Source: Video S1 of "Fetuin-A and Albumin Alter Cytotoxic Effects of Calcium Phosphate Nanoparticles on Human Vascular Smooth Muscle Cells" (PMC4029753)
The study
The authors add synthetic calcium phosphate (CaP) nanoparticles to cultured human vascular smooth muscle cells (VSMCs), follow how the cells respond, and test whether the serum proteins fetuin-A and albumin change that response. Such particles are found in calcified arteries.

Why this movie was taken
It shows the form of the cells while they are exposed to plain ("naked") CaP particles; the caption mentions no added protein. The cells are on a glass coverslip in physiological buffer at 37°C. Particles (25 µg/mL, expressed as calcium content) are added live; the exact moment of addition is not stated. The particle stock is not colloidally dispersed, so the particles are agglomerated. Single panel, differential interference contrast (DIC), greyscale, with no fluorescent marker shown. DIC was filmed in parallel with calcium imaging in this study, but no calcium signal is displayed here. 145 frames, about 24 s apart from the printed clock (minutes:seconds), from 00:02.5 to 57:38.6. Scale bar 50 µm.

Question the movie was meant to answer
Does the shape or surface of the cells change over about an hour with CaP particles, and if so, how and when?

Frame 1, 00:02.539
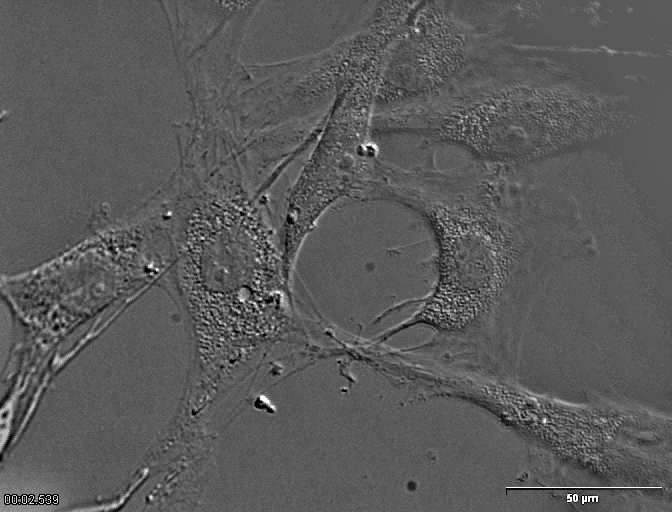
These human vascular smooth muscle cells are alive, well spread and under tension, with no sign of injury yet. Each cell is anchored to the glass, and its flattened body holds an oval nucleus, some with visible nucleoli, surrounded by densely granular cytoplasm, probably mitochondria, endosomes, lysosomes and lipid droplets. DIC shows these only as refractive-index gradients, so it cannot tell them apart. Thin, fibrous lamellae and long processes link neighbours, and the smooth concave cell edges around the cell-free gap are what actomyosin pulling between fixed adhesions would produce.

In other work, such cells contract when cytosolic calcium rises, and their membrane stays smooth as long as the actin cortex remains attached to it and the membrane is intact. CaP particles could challenge this by disturbing the membrane or by being taken up and dissolving in acidic lysosomes, releasing calcium. Loss of calcium control could then cause contraction, blebbing, swelling or death.

At this moment the outlines are smooth, the nuclei are clear, and I see no obvious blebs or rounding. A few highly refractile clumps sit on or beside cells and on bare glass; they could be early CaP agglomerates or debris, since the time of addition is unknown. This frame therefore serves as the morphological baseline.

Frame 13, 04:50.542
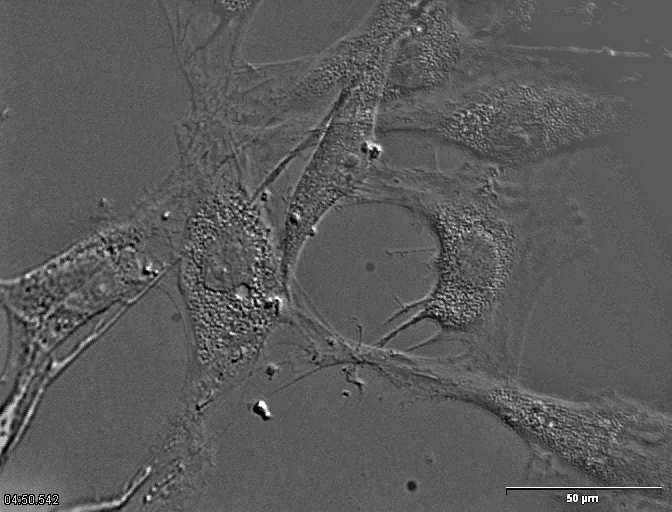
The smooth muscle cells are still remodelling their edges but show no injury response over these nearly five minutes. The cell on the nuclear side of the cell-free gap reshapes one arm reaching into it: the arm loses its curve, draws back slightly and later carries a short side spike. Across the gap, a thin, filopodium-like projection lengthens from the bundle of processes. These slow, local changes probably reflect actin assembly in the fine projections, with actomyosin tension and adhesion turnover straightening the arm. Cultured cells do this without particles, so I would not attribute it to CaP.

The cell bodies do not visibly contract, since the gap keeps its size and its edge stays smooth and concave. Nuclei and granular cytoplasm also look intact, with no blebs or swelling, which argues against gross membrane damage so far. The refractile clumps mostly stay put without clearly increasing, so particle arrival and uptake remain unproven; DIC cannot exclude an earlier calcium change.

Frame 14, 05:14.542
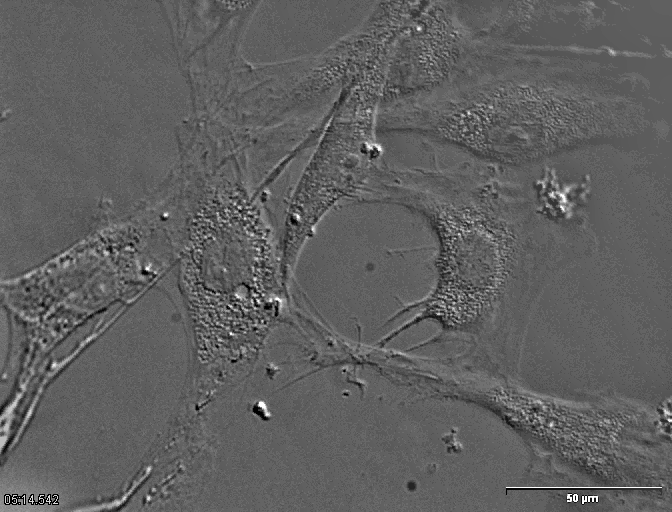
The cells have now met the particles: within one 24-second interval, rough, branched aggregates appear where there were none. They are almost certainly CaP agglomerates settling out of the buffer, since no cell could build such structures that quickly. The largest, roughly 15-20 µm across, lies over or beside the thin lamella of the cell bordering the gap. Another reaches the lower-right cell at the edge of the field, and a smaller one lands on bare glass. Addition therefore probably came just before this frame, making the earlier frames mostly a pre-exposure baseline and the older compact clumps more likely debris than CaP.

The cells show no shape response yet: the gap, nuclei and granular cytoplasm are unchanged, with no blebs or retraction. The big agglomerate is too large to be engulfed whole this quickly, so any early effect would probably come from membrane contact or from smaller particles DIC cannot resolve. A calcium rise would also be invisible here.

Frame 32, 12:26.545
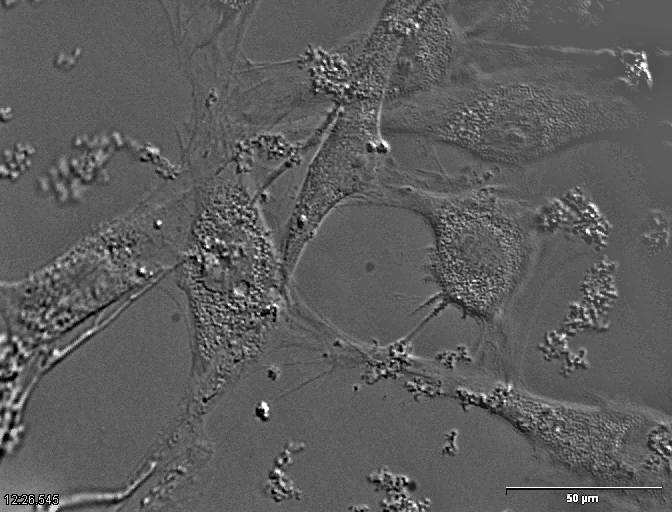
The smooth muscle cell on the nuclear side of the gap has begun to pull itself in, the first clear shape response since particles arrived. From about 7 minutes its lowest arm withdraws, shortening from about 12 to 4 µm by 10:02 while the body edge behind it steepens. The bases of its two remaining arms then converge, the long filopodium nearly disappears and short spikes fringe its once smooth gap edge. Its opposite margin later becomes sharper and more compact around the granular cytoplasm. Actomyosin contraction with local loss of adhesion would do this, leaving the spikes as probable retraction fibres. In other work, VSMCs take up CaP particles within 5-10 minutes and can show transient calcium rises (PMC5823844), so calcium-activated myosin is plausible here but not shown; ordinary remodelling remains possible in a single cell.

CaP agglomerates keep settling on cells, processes and bare glass, so exposure is still rising. Load alone does not predict the response: one agglomerate lands on the foot of the longest arm by 06:02, yet that arm holds while the bare one beside it withdraws. The left cell carries aggregates over its nuclear region yet keeps its outline, as does the sparsely loaded upper-right cell. I see no definite blebs or nuclear collapse, and surface aggregates do not prove uptake.

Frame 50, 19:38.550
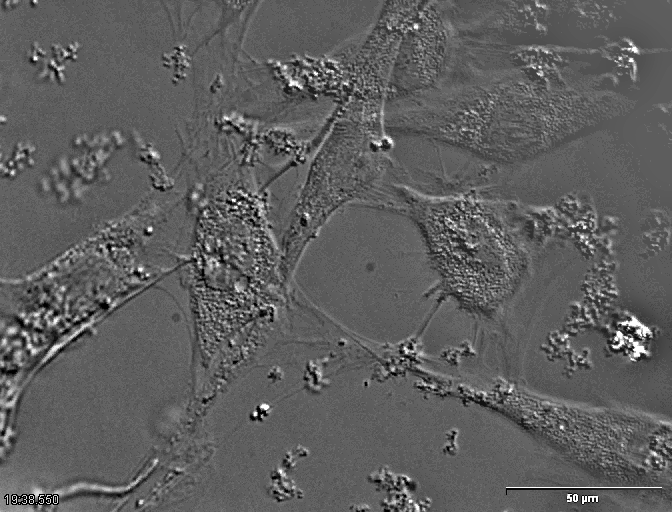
The smooth muscle cell on the nuclear side of the gap holds a strained, half-retracted shape for several minutes and then starts to give way again at its outer margin. At about 14:00 coarse relief appears within one 24-second interval over its previously clear nuclear region, and by 19:38 the nuclear outline is hard to follow. So abrupt a start suggests CaP landing on top, but folding of the cell surface or nucleus by contraction would look similar in DIC. Its upper margin draws into a taut ridge running out to the agglomerates on its lamella, and its body becomes more angular, consistent with sustained actomyosin tension against surviving adhesions. In the last interval that ridge's outer end slackens and the granular body shifts inward, the sign of an adhesion letting go, while strands below still hold the cell to its neighbour.

The upper-right cell also loses its distinct nucleolus and shows faint streaks across the nucleus, possibly early deformation, though a focus shift could contribute. More agglomerates have settled, yet the heavily loaded left cell and the gap largely keep their shape. I see no definite blebs or swelling; uptake and calcium entry remain untested here.

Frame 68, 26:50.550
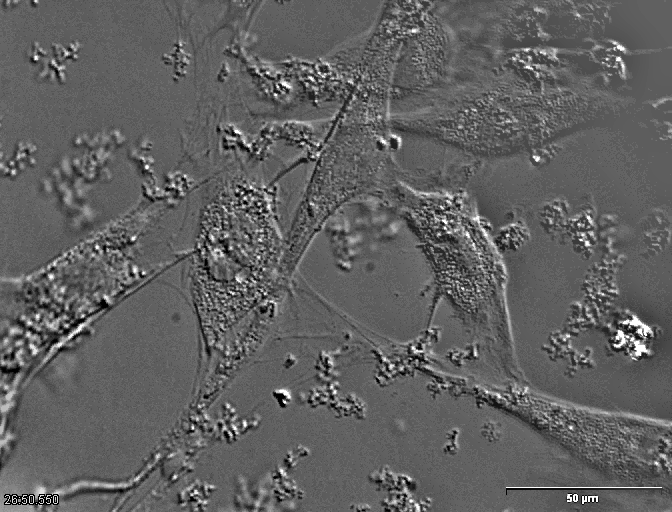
The smooth muscle cell on the nuclear side of the gap has lost its grip on the side facing away from the gap. Within about 50 seconds of the first slackening, by 20:26, its broad thin lamella there has collapsed into a steep, refractile ridge running down to an anchor on the lower-right neighbour. A switch this fast looks like adhesions failing under stored actomyosin tension, with elastic recoil piling up membrane and cortex. The ridge then fades over several minutes while the elongated shape persists, probably as the cortex settles.

A CaP agglomerate lying on that lamella is dragged about 9 µm inward and ends up against the new margin, so it was attached to the cell rather than to the glass, while its neighbours farther out stay put. Contact could have helped trigger the failure, but this is only an association. A small rounded bump near the top of the new margin could be a bleb or an attached particle.

Neighbours change more slowly: the left cell's lower end narrows into taut strands and the upper-right cell's tapered end becomes more ridge-like. Contraction may therefore be spreading beyond one cell. I see no lysis, and calcium entry remains a guess.

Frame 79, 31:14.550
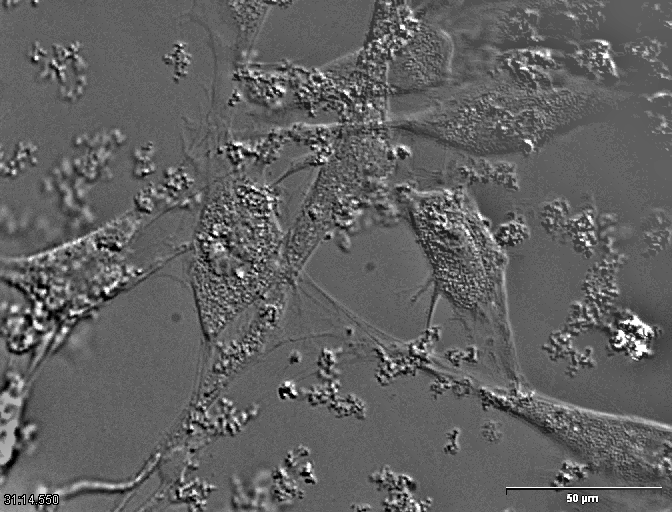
Contraction has now clearly reached another smooth muscle cell, the one at the far left edge, which supports the earlier suspicion that the response is not confined to one cell. Its lower border separates into taut strands from about 28:26, and its granular body then draws together. The change is abrupt from 30:02 onward, when its upper margin becomes a refractile ridge and clear space opens within its spread body. Such a slow build-up followed by rapid yielding again fits actomyosin tension overcoming adhesions. Rounded lumps and a very refractile mass beside it could be blebs, a rounding neighbour or CaP; DIC cannot decide.

At the lower end of the left cell's process a smooth, clear bulge about 9 by 11 µm rounds out by 27:38 and then persists. It is the earliest probable bleb, although membrane stretched between strands could look similar.

The cell on the nuclear side of the gap gives up more of its upper arm, and branched spikes, probably retraction fibres, remain on its gap edge. Agglomerates gather on the gap's opposite side, masking the spindle-shaped cell's edge; an out-of-focus clump that hung over the gap shifts about 6 µm toward that cell, so it is probably attached to it. Staggered timing suggests local contact or differing cell sensitivity, but calcium entry remains unshown, and no lysis is evident.

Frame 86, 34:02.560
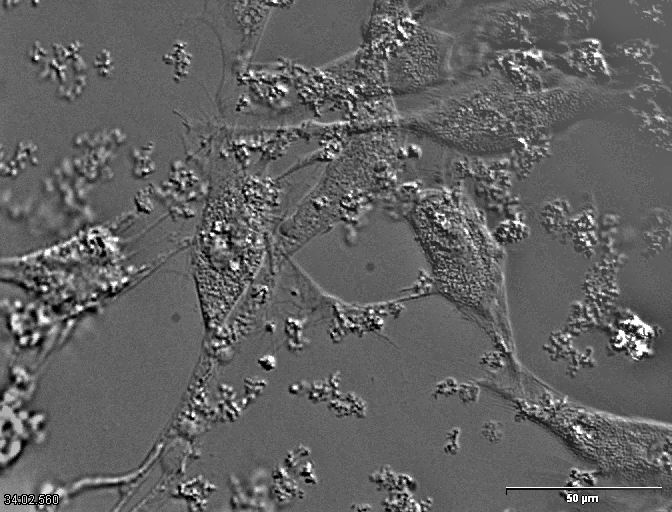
The smooth muscle cells have lost a major mechanical link: the bundle of processes crossing below the gap tears free of the lower-right cell between 33:14 and 33:38. The bundle recoils toward the left and spindle-shaped cells, and the lower-right cell's tip is left frayed, as expected when adhesions fail under stored actomyosin tension. The arm from the cell on the nuclear side of the gap stays joined to the bundle and is drawn out from about 10 to 20 µm as the bundle pulls away, so the gap is now bounded below by this taut line and shrinks. Attached CaP agglomerates travel with it, as does a refractile clump nearer the left cell, so some clumps that seemed to lie on bare glass were tethered to thin processes.

The far-left cell also draws in its side facing the left cell, leaving strands and a dense, refractile corner. Blebbing is now likelier in several places: smooth, rounded bumps appear along the left cell's lower process, and a smooth bulge starts on the upper flank of the spindle-shaped cell by 34:02, implying local membrane-cortex detachment on a cell body as well as on processes. The mass below the far-left cell resolves into round lobes that may also be blebs. DIC shows neither calcium entry nor definite lysis.

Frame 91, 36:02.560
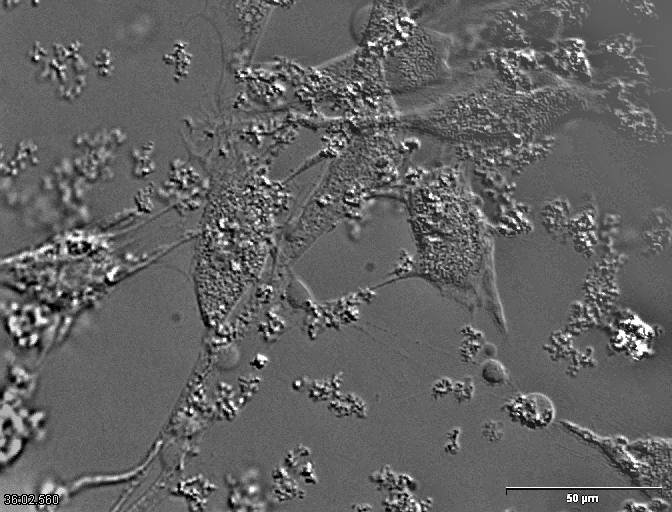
The two smooth muscle cells pull apart, and the process joining them breaks up into membrane-bound beads. The lower-right cell's spread tip first narrows into a taut strand by 34:50, when a swelling already forms on a torn side branch. The joining process is thin and beaded by 35:14 and has parted by 35:38: the cell on the nuclear side of the gap draws back to a tapered spike and a boxier body, while the lower-right cell recoils away. Actomyosin tension on weakening adhesions explains the separation.

The remnants round into smooth spheres, a bare one of about 6 µm and a larger one of about 12 µm that carries a CaP agglomerate and is almost or fully detached by 36:02. Such rounding suggests that cytoskeletal support has been lost, letting membrane tension bead the process; water entry through damaged membrane could also contribute. CaP contact may have helped, but bare-looking spheres form too.

A clear bulge grows beside the left cell's lower process, another on the strand below the gap, and the one on the spindle-shaped cell's upper flank widens steadily, strengthening the case for blebbing. So processes break up while at least one cell body already blebs. Cell bodies remain granular, without definite lysis.

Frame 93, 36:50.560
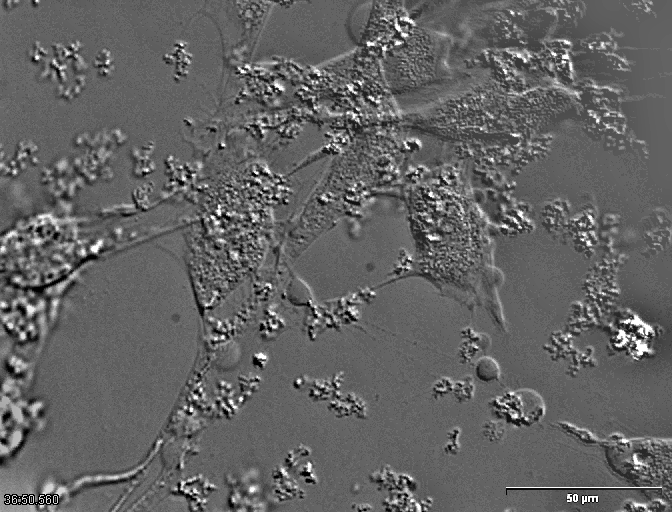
Contraction now runs through several coupled cells at once, with new membrane bulging. The far-left cell rounds fastest: by 36:26 its body has drawn into an oval with a smooth, refractile lower border. Its strands to the left cell stay attached, and the left cell's side border and lower tip shift toward it, so it probably transmits actomyosin tension to its neighbour.

The upper-right cell's outer end, which had been creeping inward, now slides in by about 9 µm over these 48 seconds toward a blunt edge. CaP agglomerates move with it and fine, probable retraction fibres trail behind, so at least some particles are attached to the cell. An even, fast slide like this fits adhesions slipping in series rather than one anchor snapping.

By 36:50 smooth bulges also appear on the outer margin of the cell on the nuclear side of the gap and on the lower-right cell's body. These are probable blebs, so membrane-cortex failure now affects several cell bodies, as the still-widening bulge on the spindle-shaped cell also shows. The beads drift farther from the lower-right cell, supporting detachment. Calcium entry and lysis remain unshown.

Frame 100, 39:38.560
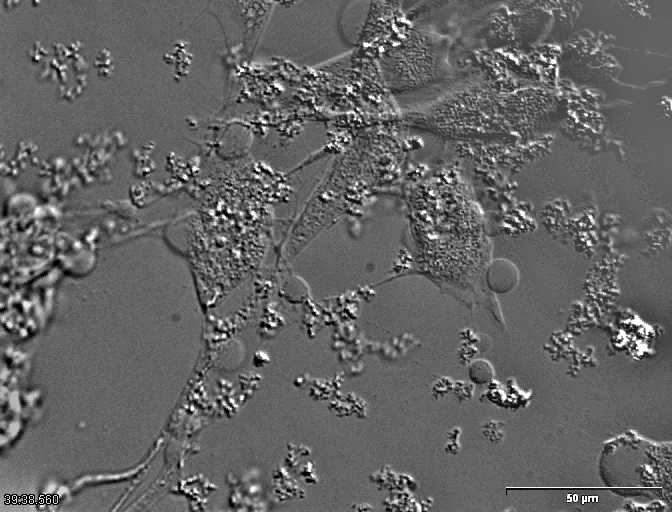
Blebbing has become the main response and now involves most cells in view. The bulge on the outer margin of the cell on the nuclear side of the gap swells into a sphere of about 10 µm, mostly by 38:26, and from about 38:50 a second, fainter bleb lifts from the same cell's gap-facing border. The left cell raises one bleb at its upper end, then another on its side border; the far-left cell pushes out several from 38:02, and the spindle-shaped cell's flank bleb has reached about 14 µm at its base. Their smooth, clear contents suggest that pressure drives cytosol under membrane freed from its cortex, while organelles stay behind. In other cells, blebs stop expanding after 10-30 seconds and retract over 1-2 minutes as cortex re-forms beneath them (PMC4632591); these keep growing for minutes, so cortex repair is probably failing, perhaps with water entry.

Contraction continues: the lower-right cell's tapered process is withdrawn by 37:38 and its end balloons, while the upper-right cell's outer end shortens by several more micrometres.

The CaP-carrying bead loses its membrane sphere between 36:50 and 37:38, leaving a compact agglomerate, so that fragment probably ruptured. The bare bead nearby survives. Cell bodies stay granular without clear lysis, and calcium entry remains unshown.

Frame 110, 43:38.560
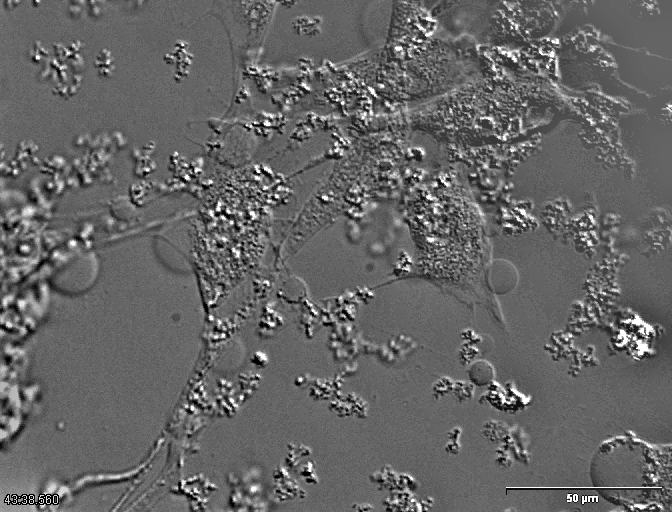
Most of the cells' blebs do not behave like transient protrusions: they persist or keep enlarging. The far-left cell's most obvious bleb grows from about 11 to 15 µm, the left cell's side bleb expands too, and the lower-right cell's balloon widens slightly. Failed cortical repair would explain the lack of retraction, and slow growth suggests continuing inflow of cytosol or water, perhaps as ion control weakens. The cell on the nuclear side of the gap shows that fates can differ within one cell: the bleb on its outer margin peaks near 11 µm at about 40:50 and then slips back to about 10 µm, while the faint bleb on its gap-facing border keeps spreading. Once a second site yields, cytosol may flow there and relieve pressure at the first.

Contraction continues mainly among the upper cells. Their processes and attached CaP slide about 6-8 µm toward the upper-right cell, mostly between 40:02 and 40:50, and that cell gains coarse relief and a taut lower and outer edge from about 41:38, consistent with persistent actomyosin tension.

The blurred clump abruptly appearing over the gap by 42:50 is probably another agglomerate above focus. Granular bodies remain, with no clear lysis; membrane permeability and calcium entry are untested.

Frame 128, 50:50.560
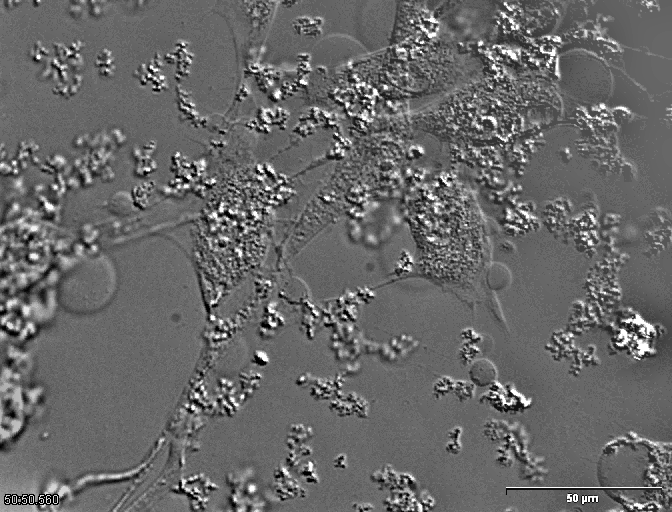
The smooth muscle cells' blebs now diverge, some swelling while others shrink, so they are not all fed by one steady inflow. The far-left cell's bleb widens from about 15 to 19 µm, mostly before 48:26, consistent with continued cytosol or water entry under membrane freed from cortex. The left cell's side bleb instead narrows step by step from 43:38 and is gone by 44:50, exposing again the faint concave edge that ran there before blebbing. Shrinkage spread over about a minute suits retraction by re-formed cortex, as in healthy blebs, better than sudden rupture, and the cell's granular body stays full.

The cell on the nuclear side of the gap changes in both directions: its outer bleb shrinks from about 10 to 8 µm while the faint bleb on its gap-facing border extends to about 10 µm beyond the cell. Fluid shifting between them is one explanation. The lower-right cell's balloon also shrinks slightly.

At the upper-right cell's blunting outer end a bleb emerges by about 45:14, while the tapered tip is being lost, and it reaches about 17 µm; a thin strand still ties that end to its CaP clump. Another bleb swells from the upper cells' border. Contraction pressurising a weakened cortex would fit. The detached bare bead slowly swells too, which no cell contraction can drive, so water entry is probably part of the picture. Calcium entry and permeability remain untested.

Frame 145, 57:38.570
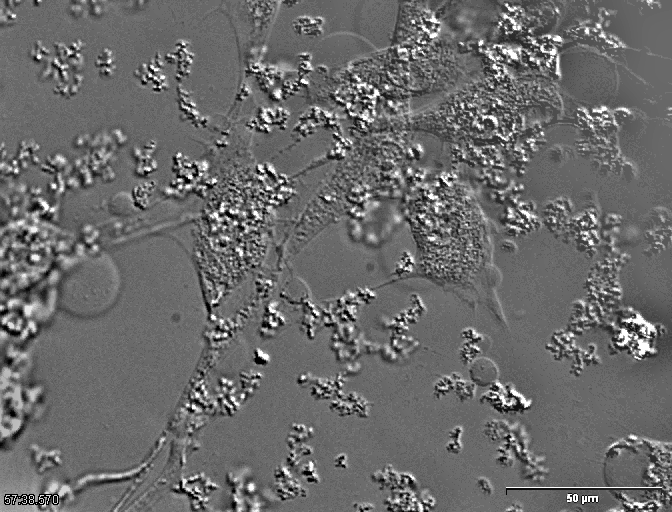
The smooth muscle cells have largely settled into a contracted, blebbed state. Their bodies and surviving strands barely move over nearly seven minutes, so stored tension has probably been mostly released or is balanced by the remaining adhesions.

Bleb growth also slows. The far-left cell's bleb stays near 19-20 µm and contains fine granules, so it is not entirely free of particulate cytoplasm. The upper-right cell's end bleb enlarges by only about 2 µm. On the cell by the gap, the outer bleb sinks back against the margin while the gap-facing bleb persists, and the lower-right cell's balloon also shrinks slightly, perhaps through pressure loss or partial cortical recovery. The bare bead still encloses its contents and has widened by about 15% since 39:38, roughly half as much volume again, consistent with slow water entry into a fragment that has no cell body to feed it, though slight defocus could add to its apparent size.

CaP agglomerates still land, without a new abrupt retraction. Over the hour, this movie shows retraction first, then widespread blebbing alongside the breakup of processes. Cell bodies remain granular without obvious lysis, but viability, calcium entry and particle causation cannot be settled from DIC without a particle-free control.

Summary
Vascular smooth muscle cells hold their spread shape by balancing actomyosin tension against adhesions, while an actin cortex supports the membrane. Until 04:50 they show only ordinary edge remodelling. CaP agglomerates appear by 05:14 and keep settling. From about 7 minutes, and clearly by 12:26, the cell on the nuclear side of the gap retracts its arms; it then holds until about 19:14, and by 20:26 its outer lamella has collapsed, dragging an attached agglomerate with it. The far-left cell contracts abruptly from 30:02, links between cells tear between 33:14 and 35:38, and one broken process rounds into membrane-bound beads by 36:02. A first probable bleb forms on the left cell's lower process by 27:38; others appear from 34:02, including one on a cell body, and involve most cells in view by 39:38. Some blebs then grow while others shrink or vanish, and by 57:38 the cells are contracted, blebbed and nearly still. The sequence fits tension overcoming adhesions, then membrane separating from a weakened cortex. Calcium overload could drive both, but the movie does not show it. Other work on VSMCs reports uptake of CaP particles within 5-10 minutes, transient calcium rises, membrane damage and death in some cells (PMC5823844).

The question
Yes, shape and surface both change: retraction begins about 2 minutes after particles first appear, and widespread blebbing follows about half an hour later. The 00:02 and 12:26 frames show the first retraction, 34:02 the broken link and early blebs, 39:38 widespread blebs and 57:38 their persistence. The movie answers "if" and "when" clearly for these cells, but "how" only partly. Contraction and blebbing are inferred from form; the molecular trigger is not visible. Attribution to CaP is supported by timing alone, because there is no particle-free control in this single field. DIC also cannot establish uptake, calcium entry, membrane permeability or death.

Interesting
1. Visible particle load does not predict response timing. The left cell carries agglomerates over its nuclear region at 12:26 yet keeps its outline while a neighbour retracts, and in that neighbour the arm with CaP on its foot holds while a bare arm withdraws. Unresolved particles, uptake or individual sensitivity may matter more. Confidence is moderate, from few cells. Test with labelled CaP and single-cell calcium imaging, with and without uptake inhibitors.

2. Large blebs often fail to retract and have different fates, even on one cell: beside the gap, the outer bleb shrinks from about 11 to 7 µm while a gap-facing bleb spreads. The far-left cell's widens to 19–20 µm, while the left cell's side bleb, after several minutes, withdraws over about a minute by 44:50. Local cortex repair and shared pressure may both matter. The divergence is clear; the mechanism is uncertain. Test with actin and membrane reporters, a permeability dye, myosin inhibition and altered osmolarity.

3. A broken process leaves a bare membrane bead lasting over 21 minutes and widening by about 15% from 39:38, while a CaP-carrying one loses its membrane between 36:50 and 37:38. Swelling of a detached fragment points to water entry rather than cell contraction; particles might rupture such fragments, or fragments might seed mineral. This is speculative, from two beads, and slight defocus may exaggerate the growth. Test by membrane labelling, a permeability dye, electron microscopy and mineral staining of shed fragments.

